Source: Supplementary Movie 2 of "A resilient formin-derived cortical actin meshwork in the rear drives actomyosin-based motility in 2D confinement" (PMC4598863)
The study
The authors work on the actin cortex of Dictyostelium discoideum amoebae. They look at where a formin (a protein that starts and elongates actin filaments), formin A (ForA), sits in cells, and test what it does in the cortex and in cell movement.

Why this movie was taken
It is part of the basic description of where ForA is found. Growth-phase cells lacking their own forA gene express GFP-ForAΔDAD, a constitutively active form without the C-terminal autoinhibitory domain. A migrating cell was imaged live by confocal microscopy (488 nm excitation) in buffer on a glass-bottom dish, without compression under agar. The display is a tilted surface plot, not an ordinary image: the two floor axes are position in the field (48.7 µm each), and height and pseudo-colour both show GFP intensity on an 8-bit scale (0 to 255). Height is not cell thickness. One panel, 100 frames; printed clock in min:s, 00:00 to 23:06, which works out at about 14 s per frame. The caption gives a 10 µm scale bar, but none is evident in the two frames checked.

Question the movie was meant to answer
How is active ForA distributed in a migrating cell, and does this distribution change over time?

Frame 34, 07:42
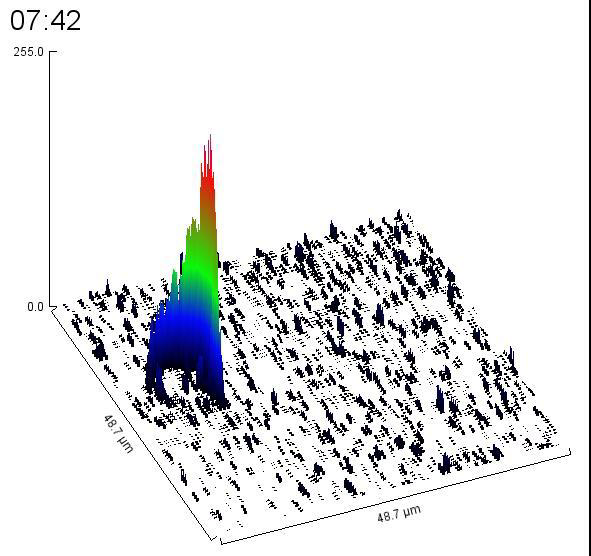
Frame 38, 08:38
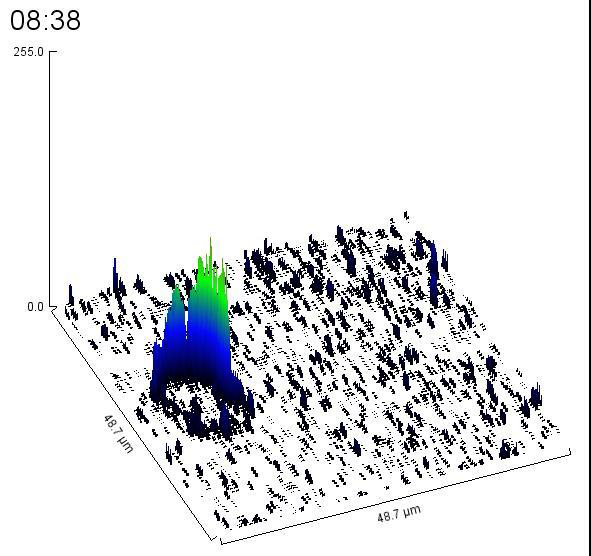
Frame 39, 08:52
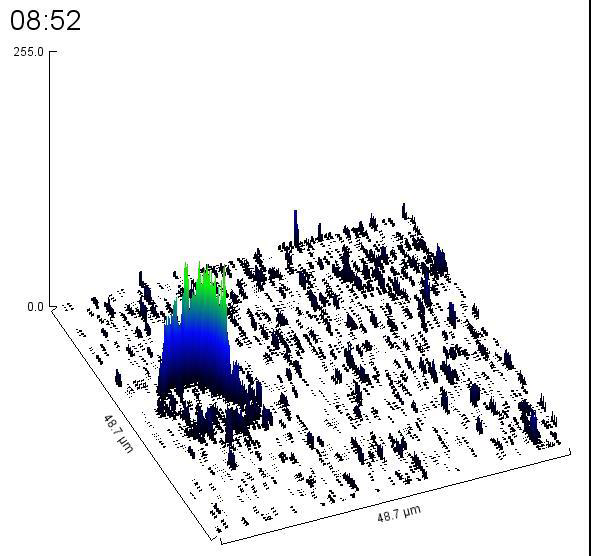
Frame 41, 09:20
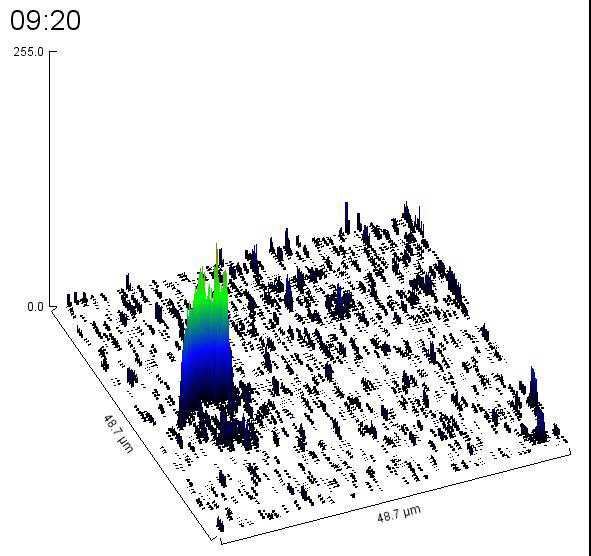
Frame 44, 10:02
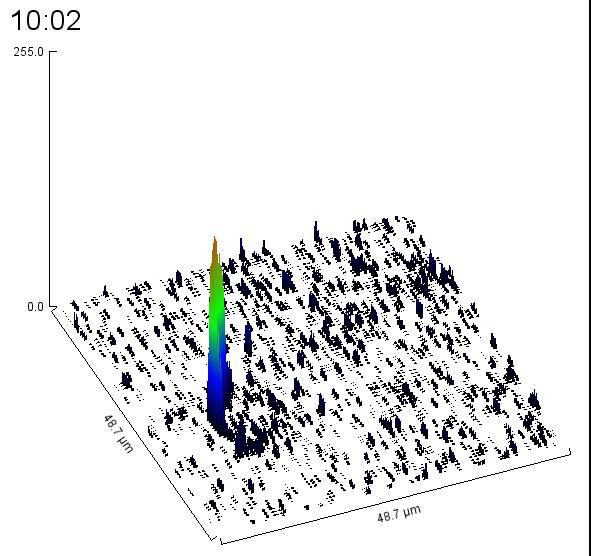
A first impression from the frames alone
The ForA domain slides about half-way round the cortex in a near-reversal without vanishing. Seen: between 06:46 and 10:58 the bright cortex stays continuous while the cell turns twice by about 90 degrees. No separate new rear cluster appears before the old one is lost. The first turn works by growth of a wall along one flank, at a high peak. The second works by the broad arc shrinking onto one end. Inference: rear identity may be a persistent domain that is displaced, by two different routes, rather than erased and rebuilt. Which comes first, ForA shift or turn, is unresolved.

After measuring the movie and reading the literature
Rear formin patch slides around a turning amoeba
In one amoeba that nearly reversed its path in two turns, the patch of active formin marking its rear stayed essentially in one piece and moved about half-way round the edge, and a second cell did something similar twice but, in its one sharp reversal, lost most of the patch before a new one appeared.

What could not be done comes first: rotation of the whole cell was not tested with an internal marker, the amount of formin during the turn cannot be measured in this display, and the plot in Supplementary Fig. 2c was not seen.

A crawling amoeba keeps a stiff rear, and active formin A marks it. When the cell turns, is that mark wiped off and painted elsewhere, or does it slide?

The movie is a tilted intensity plot, so I converted colour to height and dropped each pixel to its base, recovering the cell edge. The first reader's description holds for this one cell. Between frames 29 and 48 it turned twice, about 200° in all, and the formin angle rotated about 230-250°. One arc held at least 96% of the bright signal near the cell in 18 of 20 frames, falling to 93% and 81% in the other two, and always overlapped its previous position. A stricter polar test broke the arc in six of 20 frames, so it is nearly, not perfectly, continuous. The arc widened from about 120-140° to 230-310° while its old end stayed put, then shortened to about 100°. Rigid rotation would not do this; partial rotation remains possible.

The order is only partly settled. Formin followed heading by about 56 s here and by about 40-100 s in two windows of movie 4; a fourth window gave no maximum. In the main movie a constant angular offset without delay fits equally well.

Movie 4, a plain image of another cell, shows two slides. Between them, in its single sharp reversal, the formin excess fell from 475 to 13-29 and a new peak appeared by frames 89-92. That counts against rear identity always persisting: it fails in one of one sharp reversals. Even this is not a clean rebuild, because the dim gap lasted about 30 s and the jump continued the same sense of rotation. Autoinhibited formin showed no cortical patch in sampled stills.

The paper reports relocation in sharply turning cells, with lower, even formin in between. It does not, in what I read, describe a connected slide. The nearest results opened are the paper itself, PTEN crescents circulating in drug-treated Dictyostelium, and U-turns versus repolarisation in neutrophils. The paper's rule that formin sits where the edge retracts would predict most of what I see.

I judge it real but modest: a new case of a known kind, from three stretches in two cells. Whether turn type selects slide or rebuild rests on one reversal and is untested, as is any mechanism.

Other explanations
1. Bodily rotation of the cell carrying a fixed rear (about 20%). For: no fiducial, no rotation test run, and a tail on a curved path lags by geometry. Against: arc width changes ~120° to 230-310° to ~100° with the ends moving at different times, and lab-frame contours deform. Width depends on one threshold and a noisy cell centre. Partial rotation is not excluded.
2. Dissolution and fresh assembly between frames or out of the focal plane (about 10% as main route here). For: 14 s sampling, one section, six of 20 frames with more than one polar segment, and something like it in movie 4. Against: overlap of at least 0.52 in every frame pair and no second patch above 10%.
3. Display artefact (about 3%). Occlusion and near-saturation do affect amplitude. Against: inverted positions are coherent, and movie 4, a plain 2D image, shows a slide.
4. ForA shift precedes the turn (separate question, about 10-15%). Against: every tested window fits better with ForA later than at zero or negative lag, but centroid velocity is a smoothed proxy for protrusion and a fixed offset fits the main movie equally well.

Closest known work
PMC4598863 (source, opened): nearest. Same protein and relocation to the new rear. It describes loss, even distribution and reappearance in sharp turns. Left as new: a connected crescent in gradual turns (2 cells), and growth on one flank before loss at the other end (1 sequence).
PMC3199247 (opened, passages): in latrunculin-treated Dictyostelium a crescent of the tail marker PTEN circulates while the cell does not rotate. Same idea of a moving rear-state domain; differs in marker, drug and immobile cells.
PMC8595366 (opened, passages): polarised neutrophils often steer the original front in a U-turn instead of repolarising. Same two kinds of turn; differs in cell and marker.
PMC6203803 (abstract only): PTEN-PIP3 mutual inhibition gives bistable polarity.
PMC8855053 (abstract only): PI(4,5)P2 and PI(3,5)P2 gradients shape the Dictyostelium back state.

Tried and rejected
A first colour-to-height calibration smeared the map and was replaced (a check stopped with an error after two frames, and those two were used). Cell masks fail at several frames after 52 (area up to 469 µm²), so later velocities are not used. Movie 4 segmentation is unreliable after about frame 121 and its background rises, so peak/median was used. The 6-fold signal fall was not taken as real loss. My first draft gave 87% as the lowest share of signal in the main arc; rechecking a check gives 81% (frame 48). The delay in the main movie was downgraded because a fixed offset fits as well.

